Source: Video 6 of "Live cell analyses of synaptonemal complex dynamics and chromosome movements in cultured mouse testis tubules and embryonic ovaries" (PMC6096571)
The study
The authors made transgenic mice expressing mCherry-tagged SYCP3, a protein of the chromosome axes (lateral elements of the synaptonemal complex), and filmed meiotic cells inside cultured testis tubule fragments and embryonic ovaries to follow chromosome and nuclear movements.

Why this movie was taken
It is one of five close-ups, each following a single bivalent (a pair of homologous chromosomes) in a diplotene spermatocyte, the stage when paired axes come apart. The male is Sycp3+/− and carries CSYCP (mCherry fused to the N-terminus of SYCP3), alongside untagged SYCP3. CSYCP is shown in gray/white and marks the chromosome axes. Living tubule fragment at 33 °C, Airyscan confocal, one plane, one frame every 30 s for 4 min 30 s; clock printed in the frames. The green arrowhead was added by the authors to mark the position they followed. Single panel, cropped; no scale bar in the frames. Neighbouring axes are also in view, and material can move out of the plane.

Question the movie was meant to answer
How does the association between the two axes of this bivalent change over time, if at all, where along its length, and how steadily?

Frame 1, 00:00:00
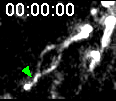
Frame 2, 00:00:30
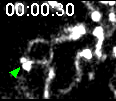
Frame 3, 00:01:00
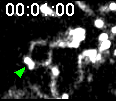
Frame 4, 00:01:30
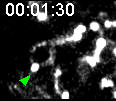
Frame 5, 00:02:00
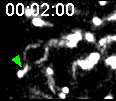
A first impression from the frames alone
The linked end switches reversibly between a shared stem with a knob and a two-lobed body, and the loop is widest in the two-lobed frames. Seen in frames: a knob on a short stem (1, 5, 6, 8, 9) alternates with a compact body (2-4, 7, 10). In 2, 3 and 10 the body has two lobes and the loop is at its widest. In 10 the inner axis reaches one lobe and the outer axis points toward the other. Established: diplotene desynapsis is usually described from fixed cells as progressive, with remnants persisting at centromeres and chiasmata. Inference: the homologous ends may open and re-close within 30-60 s, so the terminal association would be dynamic rather than a static remnant. Against this, axis length around the loop does not rise by the length of the lost stem, which favours folding or tilt. A mixture of opening and tilt fits both facts.

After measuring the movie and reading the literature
Chromosome-pair tip seems to open and close
In one chromosome pair of a living mouse sperm-precursor cell, the joined end changes within 30 seconds between a short stalk and a two-lobed blob and back, which the authors already plotted as unzipping and re-zipping, but a single image plane cannot tell this from an intact stalk that swings or folds.

The test that would decide this, a fast 3D recording with a central-element marker, does not exist here, and one substitute I relied on failed on a positive case. The cause therefore stays open.

What is seen concerns one bivalent over ten frames. Its upper-right end and lower-left end are joined, with a loop of separated axes between. The lower-left stem shortens from 16.6 to 5.6 px in 30 s, returns to about 15.7 px and falls to 9 px; four of nine steps exceed 5 px, two in each direction, with placement error near 2 px. Two lobes, 0.6-0.7 um apart, appear in 3 of 10 frames (2, 3, 10), and the loop is widest in those three. Frames 4 and 7 are single bodies, so this is a range of shapes rather than a two-way switch. In the two-lobed frames the body lies 56-84 degrees across the loop, against 1-22 degrees in the other seven.

Opening predicts this, since each homologous end would carry one lobe. A stem that hinges sideways predicts it too. The loop arms do not lengthen as the stem is lost (slope -0.10, 95% -0.59 to 0.36), although a synthetic opening is detected. I first took that as evidence for folding. But in Video 8, where the end looks open, the arms do not lengthen either, so axes may compact or leave the plane during opening. Other measurements also go against folding: the distal limb keeps its length, which leaves only a local hinge, and the frame 2 body is larger than a knob plus stem. Against opening, the outer axis fades almost to background before reaching its lobe in frame 10. I put the two near even.

None of the four other movies opened repeats the full reversal; Video 8 shows the opening half.

The paper already reports it. It names bivalent b as resynapsing, plots the swings in Fig. 7f and prints both forms in Fig. 7b; my stem lengths follow its curve. Lengths came from one XY plane. Fig. 5 and Fig. S2 add no dynamics. Paired centromeres with residual SC proteins and SYCP3 gathering at axis ends are known in mouse diplotene, and could explain a bright, lasting link.

So this is a rediscovery. What remains is a caution about one bivalent: constant 3D stem length with both axes together through the two-lobed views would refute opening, and ends resolved apart in 3D would support it.

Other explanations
1. Reversible opening and re-meeting of homologous ends (first reader, authors), about 45%. For: lobes 0.6-0.7 um apart, above the ~0.1 um spacing of synapsed axes (established); loop widest in 3 of 3 two-lobed frames; 1 of 4 other movies reaches a similar open form. Against: no gain in loop length here; the outer-axis link to the upper lobe is dim (minimum 39, 48, 13 of 255 in frames 2, 3, 10), and the path method avoids the other lobe by construction.
2. Pure in-plane unzipping at constant axis length: unlikely (<5%). The slope argues against it, but with a margin that only just clears landmark error; axis compaction into the lobes is not excluded.
3. Tilt of the whole bivalent: unlikely (<5%); distal limb constant.
4. Another chromosome's end abutting the knob, about 5%. In Video 5 two knobs range between about 8.5 and 20 px apart over ten frames (hand-placed; identity uncertain). Against: the second lobe appears together with stem loss.
5. Clipping or display scaling: can merge knob and stem, cannot turn the body across the loop. Contributory only.

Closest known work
Nearest: PMC6096571 (source, opened): same bivalent, same reversal, plotted and named resynapsis. Left over: only the caution that lobe orientation and loop length do not settle opening against folding.
PMC3386160 (opened, passages): fixed mouse diplotene; paired centromeres persist with SYCP1/SYCP3. A possible reason for a lasting linked end; no live dynamics.
PMC4263375 (opened, passages): live mouse spermatocytes; SYCP3 gathers at axis ends and telomere motion falls in diplotene. Explains bright knobs, and speaks somewhat against a strongly driven swing; no opening/closing in passages read.
PMC9939684 (opened, passages): live yeast Zip1-GFP; abortive SC disassembly during assembly. Different organism, stage and marker.
PMC6596450, PMC5508023 (not opened): SC disassembly / axis remodelling in cereals.

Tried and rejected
- Length conservation as proof of folding: detects a synthetic opening, but the open-looking end in Video 8 also shows no gain, so it is not diagnostic.
- Whole-bivalent tilt: distal limb unchanged.
- Lobe attachment by least-cost paths: biased and dim, not proven.
- Neighbouring rods as tilt control: blobs merge and swap identity, unusable.
- Body size match: holds for frames 3 and 10, fails for frame 2.
- Intensity budget: impossible, clipped.
- Repeated frames: none.
- Six literature searches gave no second live mouse record of end opening/closing.

